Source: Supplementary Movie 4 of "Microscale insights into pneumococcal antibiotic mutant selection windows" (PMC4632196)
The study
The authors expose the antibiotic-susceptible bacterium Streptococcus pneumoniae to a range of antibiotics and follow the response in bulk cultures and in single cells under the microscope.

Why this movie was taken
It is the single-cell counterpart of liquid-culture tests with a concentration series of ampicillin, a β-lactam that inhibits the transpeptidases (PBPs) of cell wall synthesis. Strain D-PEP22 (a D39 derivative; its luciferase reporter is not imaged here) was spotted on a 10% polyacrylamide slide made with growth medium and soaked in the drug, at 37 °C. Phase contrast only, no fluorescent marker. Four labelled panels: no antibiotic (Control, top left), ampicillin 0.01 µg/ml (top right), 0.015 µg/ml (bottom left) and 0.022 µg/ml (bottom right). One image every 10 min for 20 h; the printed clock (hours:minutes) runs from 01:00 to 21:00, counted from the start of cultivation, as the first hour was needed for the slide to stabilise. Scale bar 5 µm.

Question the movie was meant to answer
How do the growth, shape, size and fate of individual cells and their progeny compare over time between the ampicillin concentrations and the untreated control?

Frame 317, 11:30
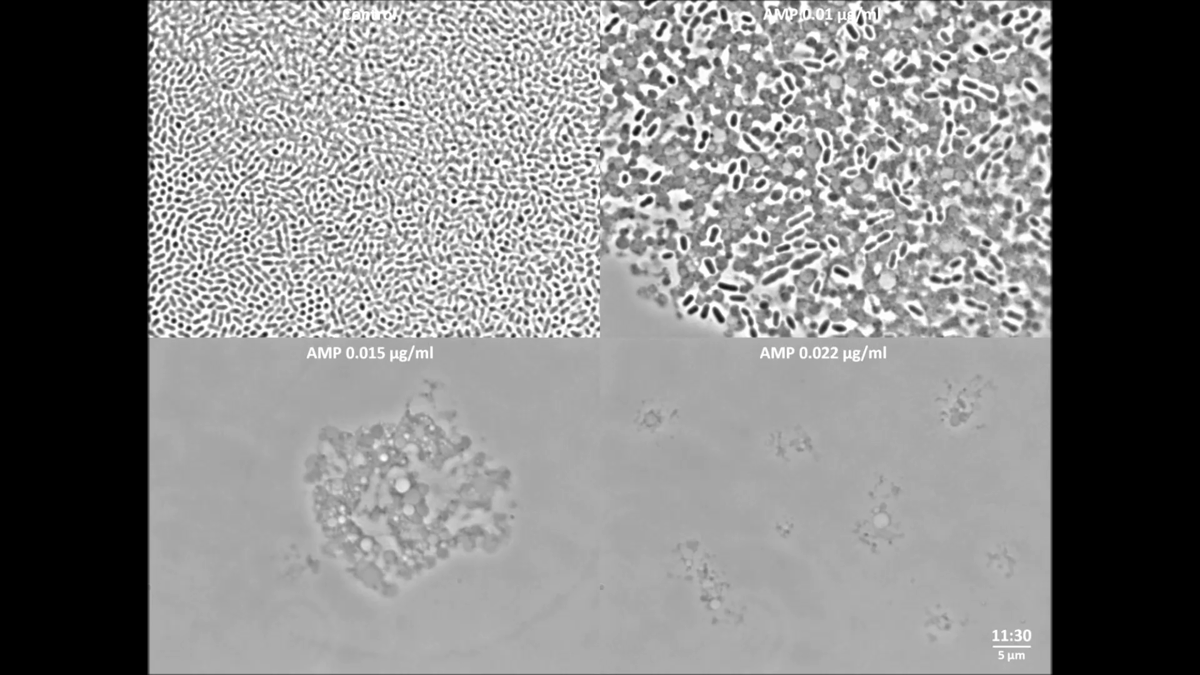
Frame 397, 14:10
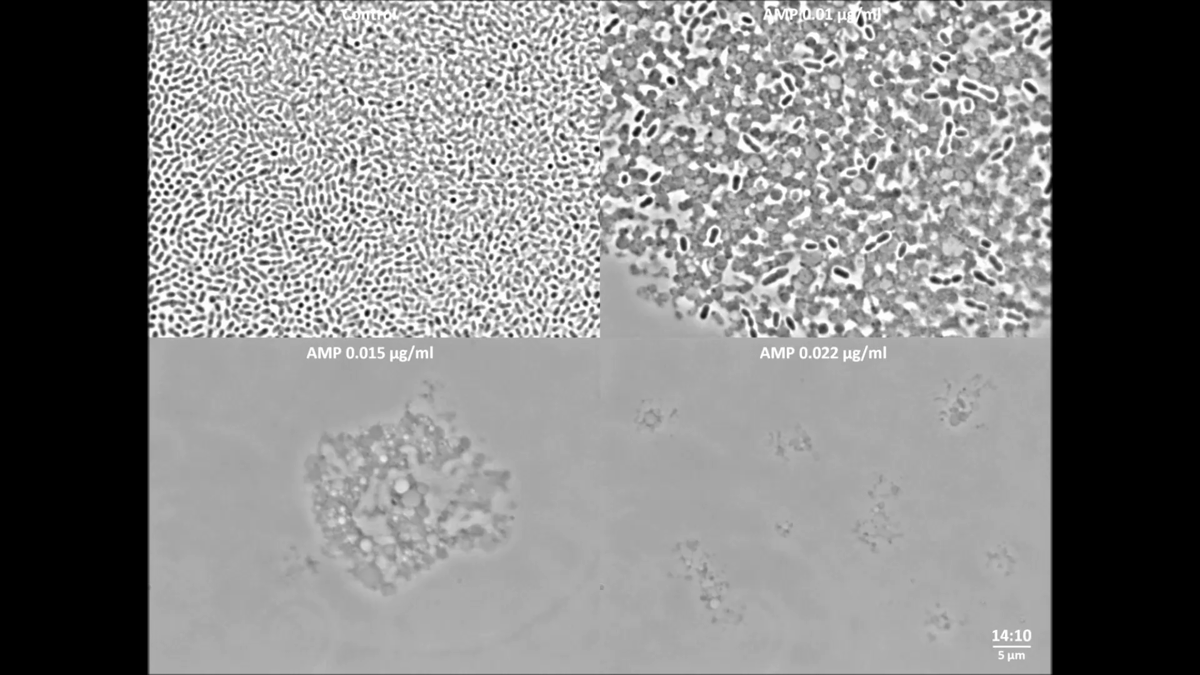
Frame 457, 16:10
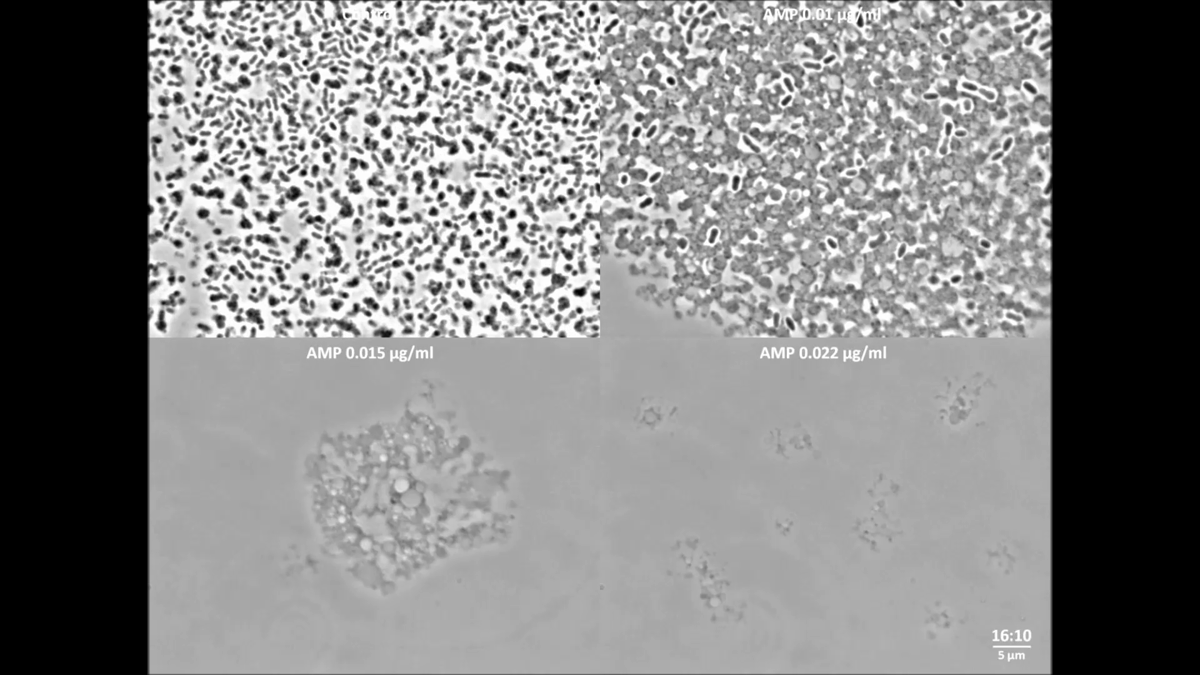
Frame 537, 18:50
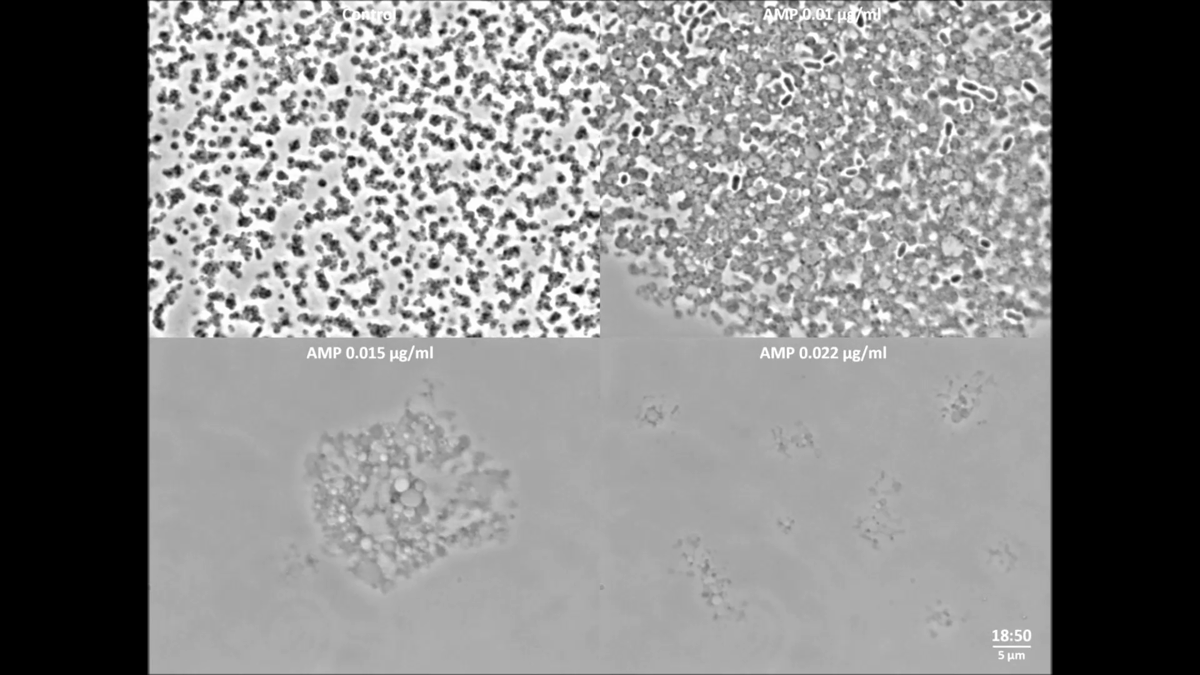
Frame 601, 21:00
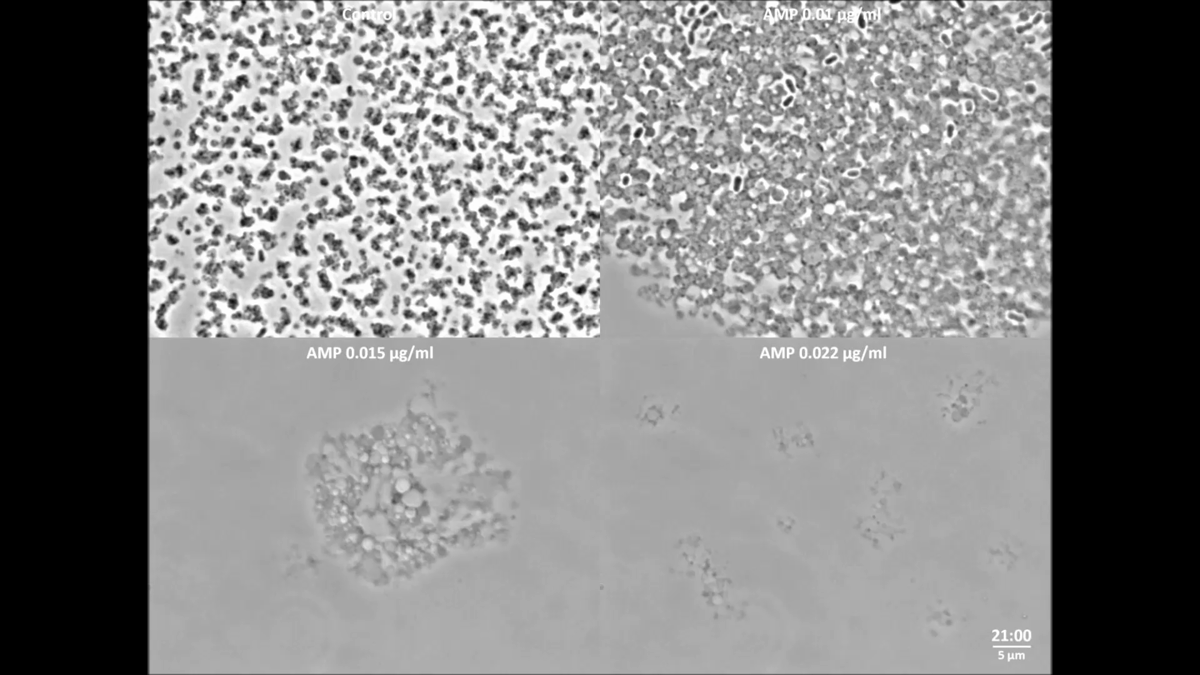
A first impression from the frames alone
A settled, untreated pneumococcal lawn breaks up as a travelling transition into a labyrinth of clumps with fairly regular spacing. Seen: the even lawn barely changes for about eight hours. Gaps then open along one edge (about 14:30), the interior follows (15:10-15:40), and at 16:20 single ovococci remain distinct mainly toward the upper right. By 17:00 the whole field is evenly spaced clumps and gaps, which then freeze. Inference: cells that had stopped growing became mutually attractive, or lost whatever held them apart, and coarsened until the contacts jammed. A moving onset suggests a spreading trigger, such as autolysin or DNA released by the first lysed cells, loss of capsule or surface charge, or drying from one side. Autolysis in stationary phase is known for this species, but such a pattern in a monolayer is not explained by the background.

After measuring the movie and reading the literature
Untreated pneumococcal lawn clumps as its cells autolyse
In 2 of 2 drug-free lawns filmed, crowded pneumococci that had long kept small gaps between them stuck together into clumps at about the time they rounded up; in the one lawn described here this began in patches rather than as a travelling wave, and it is most likely part of the autolysis the authors already report.

What could not be tested comes first: no DNA, membrane or capsule marker, no lytA mutant, no drug-free capsule mutant, and no tracked single cells. Cause is therefore inferred throughout.

Untreated pneumococci fill the control panel by about six hours, then sit nearly still with a narrow gap around each ovococcus. From about 14:20 gaps widen, cells touch, and by 17:00 the field is small dark clumps between clear spaces. The dominant spacing goes from 1.15 to 2.8 um and objects fall from 898 to 353. Part of the measured size increase is darkening past a threshold, but the merging is plain to see, and drift or focus do not explain it here.

The reader's travelling transition is not supported. Early gaps do lie at the lower left, but upper right and bottom centre are also early and the top middle is last. Half-times in 54 windows fall within one hour; a straight gradient explains 12-23%, with no left-right part. Onset is patchy and nearly synchronous. Regular spacing is slight and was present before clumping.

Movie 5 gives one independent repeat. Its wild-type control is the same recording; its HRP control clumps about three hours later. So 2 of 2 drug-free lawns do it, one per strain. The HRP lawn, against my reading, has a gradient (R2 0.44-0.50), confounded with focus and the colony edge. HRP with cephalexin does not clump by 21:00, nor do four bactericidal-drug panels, though these hold small colonies.

In both lawns isolated rods become rounder during the same period and clumps turn granular and pale. Clumping leads rounding in 5 of 6 threshold settings per lawn, but by quadrant only 2 of 4 and 3 of 4, with one control quadrant opposite; with 10-min images I claim only that they are about simultaneous. At the sparse HRP margin cells round with less clumping, with poor focus and contradictory timing. Loss of a capsule spacer is a guess: early capsule-free colonies are tighter, later values go the other way.

The paper names the event stationary-phase autolysis and prints the clumped field as the 20 h panel of Fig. 2a. LytA-dependent stationary lysis is established (PMC6456293). Left over is a descriptive detail: neighbours adhere as they autolyse, patch by patch in the wild-type lawn. Capsule and membrane dyes with a lytA mutant at one-minute sampling would decide the order and cause.

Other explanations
1. Diffusing trigger from first lysed cells (wave): about 15%. For: correlated onset (Moran's I 0.38 control, 0.43 HRP), HRP gradient R2 0.44-0.50, early gaps at lower left near the last visible colony edge. Against: separate early spots, about one-hour spread, no left-right gradient in control. HRP gradient is confounded with focus, thickness and colony edge. No front-speed measurement was possible.
2. DNA or debris as glue: about 25%, as contributor. For: clumps around early dark spots; PsrP-DNA aggregation published, shown on Staphylococcus carnosus. Against: ampicillin-lysed lawn leaves pale remains without similar coarsening (by eye on the overview sheets, not measured). DNase and dye not available.
3. Drying or slide collapse: about 10%. Against: HRP follows about 3 h later and HRP+cephalexin not by 21:00. For: HRP field refocuses and loosens at about 18:20, at onset; whether panels share a slide is unknown.
4. Passive rearrangement of a multilayer as cells shrink (no adhesion change): about 20%. For: out-of-focus second-layer cells since 06:00. Not excluded.
5. Focus, drift, splice or scaling: under 3% for the clumping.
Rivals overlap with autolysis and need not sum to one.

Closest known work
Nearest: PMC4632196 itself (opened): same footage, same event named autolysis, clumped end state printed; left over are only the clumping dynamics. Nearest outside: PMC6456293 (opened, passages): LytA-dependent stationary autolysis through a teichoic-acid switch, in delta-cps strains in liquid; no clumping in the passages read. PMC9208761 (opened, passages): same pathway, WhyD; none in passages read. PMC4773454 (opened, passages): LytA sheds capsule on exposure to antimicrobial peptides, distinct from autolysis. PMC5007671 (opened, passages): DNA-dependent aggregation by a PsrP domain on S. carnosus. Abstract openings only: PMC5461340 (zinc and pneumococcal aggregation), PMC8131026 (DNA from lysis as Pseudomonas glue). Seven searches gave no lawn-coarsening paper; full texts outside the open set were not searched.

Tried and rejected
Travelling front: plane, quadratic and permutation tests; weak and patchy in control, a confounded gradient in HRP. First onset script failed on the black border, redone. Movie 5 wild-type control as replicate: same footage. Regular spacing as a product of clumping: excess present beforehand. Clumping before rounding: threshold-dependent, contradicted in 1 control quadrant and in 1 HRP-margin setting; dropped to 'about the same time'. Shape is measured only on isolated bodies, which leaves out clumped cells. Capsule packing: early frames only, later delta-cps values go the other way.

